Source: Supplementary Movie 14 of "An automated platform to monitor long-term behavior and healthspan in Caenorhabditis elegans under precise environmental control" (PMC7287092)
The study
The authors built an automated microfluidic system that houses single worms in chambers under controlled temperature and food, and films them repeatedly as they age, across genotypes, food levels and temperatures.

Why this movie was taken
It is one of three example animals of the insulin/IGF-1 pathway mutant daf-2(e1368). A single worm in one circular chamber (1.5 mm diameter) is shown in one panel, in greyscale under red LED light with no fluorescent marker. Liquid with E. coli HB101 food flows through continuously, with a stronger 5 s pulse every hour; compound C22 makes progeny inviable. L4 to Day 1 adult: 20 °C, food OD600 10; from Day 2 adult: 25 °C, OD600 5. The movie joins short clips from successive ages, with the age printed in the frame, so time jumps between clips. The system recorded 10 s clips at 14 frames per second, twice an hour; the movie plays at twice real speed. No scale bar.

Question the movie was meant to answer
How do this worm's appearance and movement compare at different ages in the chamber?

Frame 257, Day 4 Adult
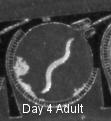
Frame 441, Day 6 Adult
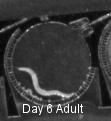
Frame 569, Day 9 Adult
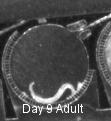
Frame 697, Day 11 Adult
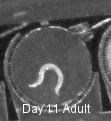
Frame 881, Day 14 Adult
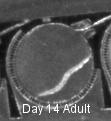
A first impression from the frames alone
Sampled activity rises in mid-life before it falls. By the movement calls in the notes, the worm moves clearly in about 3 of the 14 clips from Days 4–17 (Days 5, 10, 15). It moves in about 12 of the 19 clips from Days 18–36 (18, 19, 20, 22, 25, 26, 28, 29, 32, 34, 35, 36), then in 3 of the 20 from Days 37–56 (41, 47, 51). The 20-day bins in the summary hid this quiet, then active, then failing pattern. A simple ageing decline would not give an early adult minimum. Inference: an early quiescent state (satiety, reproduction, or the recent shift to 25 °C with low DAF-2 signalling) may lift around Day 18, possibly because feeding becomes less effective and the worm forages more. The periods were chosen after seeing the data, from one short clip per day in one animal, so sampling luck is a real alternative.

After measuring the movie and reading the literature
Mid-life activity rise not separable from chance
One long-lived mutant worm moves in more of its sampled mid-life clips (11 of 19) than its early ones (4 of 14), but with one clip of about four seconds per day this is within chance, only one of two siblings leans the same way, and the paper's average of 105 such animals falls over the same ages.

The test that would settle this, scoring every half-hourly recording of this worm, cannot be run here. What follows rests on one short clip per day.

A simple ageing story says a worm moves a lot when young and less each week. The first reader saw a daf-2(e1368) worm that was mostly still early, livelier from Day 18 to 36, then failing. The counts are nearly right. After correcting stage drift, the body shifts more than 3 px in 3 of 3 clips on Days 1-3, 4 of 14 on Days 4-17, 11 of 19 on Days 18-36 and 2 of 20 later. Several late movements include head and tail bending, so they are not only drift in the flow. The still end of Movie 15 stays at or below 1 px, so the measure can return a negative.

The pattern is weaker than it looks. The two windows do not differ reliably (p = 0.09-0.16), and a rise this large at a freely chosen boundary appears in 24% of shuffles. One of two siblings leans the same way (Movie 15, 6/14 then 11/19); the other does not (Movie 13, 4/14 then 1/18), though it may already have been failing. Over three worms the count is 14/42 then 23/56. Some results favour the reader: starting at Day 6 gives p = 0.03 in this worm and, by hand, about 0.01 when Movies 14 and 15 are pooled. Both choices were made after seeing the data, and the worms probably share one run. They do not move on the same days, which argues against a device-wide trigger.

The paper holds the larger test. Its average of 105 daf-2 animals falls through Days 4-17 and is lower on Days 18-36 under both flow conditions. The longest-lived fifth also declines, then plateaus. This refutes a large population rise, not one in a single animal. Two small features go against my reading: a bump in raw movement near Days 20-23 and a late hump in maximum centroid speed.

The best reading, at about 65%, is a fast early fall followed by weeks of scattered bouts, sampled too thinly. When this worm does move, it moves about as far later (8.1 px) as earlier (6.7 px). WorMotel recordings describe a similar decline and plateau in daf-2, and food preference over exploration is the published reason such worms sit still. Satiety lifting, reproduction ending or feeding failing are untested here.

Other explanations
1. Real mid-life rise in some individuals (about 20%). For: 11/19 v 4/14 in Movie 14, same lean in Movie 15, post hoc Days 6-17 results; daf-2 maximum centroid speed dips around Days 8-12 and reaches about 1.7 near Day 33. Against: the mean of 105 animals falls, the longest-lived cohort shows no comparable rise, Movie 13 does not rise, corrected tests are null. The proposed causes (satiety, reproduction, 25 C shift, poorer feeding, foraging) are all untested: no movie varies them and pumping is not measurable.

2. Shared device event or mixed flow state, with some clips after a pulse and others under steady flow (about 10%). For: Movies 13, 14 and 15 share background level (r = 0.96-0.98) and much of the stage drift, so probably one run; both recording types were used and pulsed values run slightly higher. Clip type is not labelled, so this cannot be tested directly. Against: Movies 14 and 15 do not move on the same days (Days 4-36 table 9/6/8/10, p = 0.49; Days 18-36 6/5/5/3, p = 1.0), and the paper finds no significant pulse effect.

3. Passive drift, stage drift or scoring error (about 5%). Against: registration, flat control clips, visible bending in the late clips viewed. Not every moving clip was checked for active bending.

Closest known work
PMC7287092 (opened; source): same strain, device and conditions; population decline then low plateau.

PMC5484621 (opened passages, figures not seen; WorMotel): nearest outside paper. daf-2 spontaneous activity falls to near zero within 10 days of adulthood and stays there; stimulated activity falls then holds a nearly constant low level in short- and long-lived animals. Same: early fall and plateau. Differs: e1370 in at least the stated lifespan test, agar wells, blue-light stimulus, no flow; no mid-life rise in the passages read.

PMC4656132 (opened passages): daf-2(e1370) worms prefer food over exploration through higher odr-10, so movement on food understates ability. Differs: plates, maximum velocity off food.

PMC9213454 (not opened; abstract opening only): activity patterns over 3 days in a microfluidic device, not ageing.

Left as new: only an unproven lean in 2 of 3 animals.

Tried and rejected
Automatic clip cutting split active clips (L4, Day 1, Day 14) and merged Days 19-20 in Movie 15; replaced with fixed starts checked against printed labels. A changed-pixel count was kept as a second measure but scores slow creeping of thin worms and edge changes highly (Days 14 and 42; Movie 15 Day 36), so displacement was used for counts. Shared movement days between Movies 14 and 15 were tested as a sign of a device-wide stimulus: none found. The Days 6-17 window favours the reader in Movie 14 (p = 0.03) but is not significant at 3 px in Movie 15 (p = 0.27), and Movie 13 goes the other way (p = 0.27). Paper curves were read by eye, not digitised.

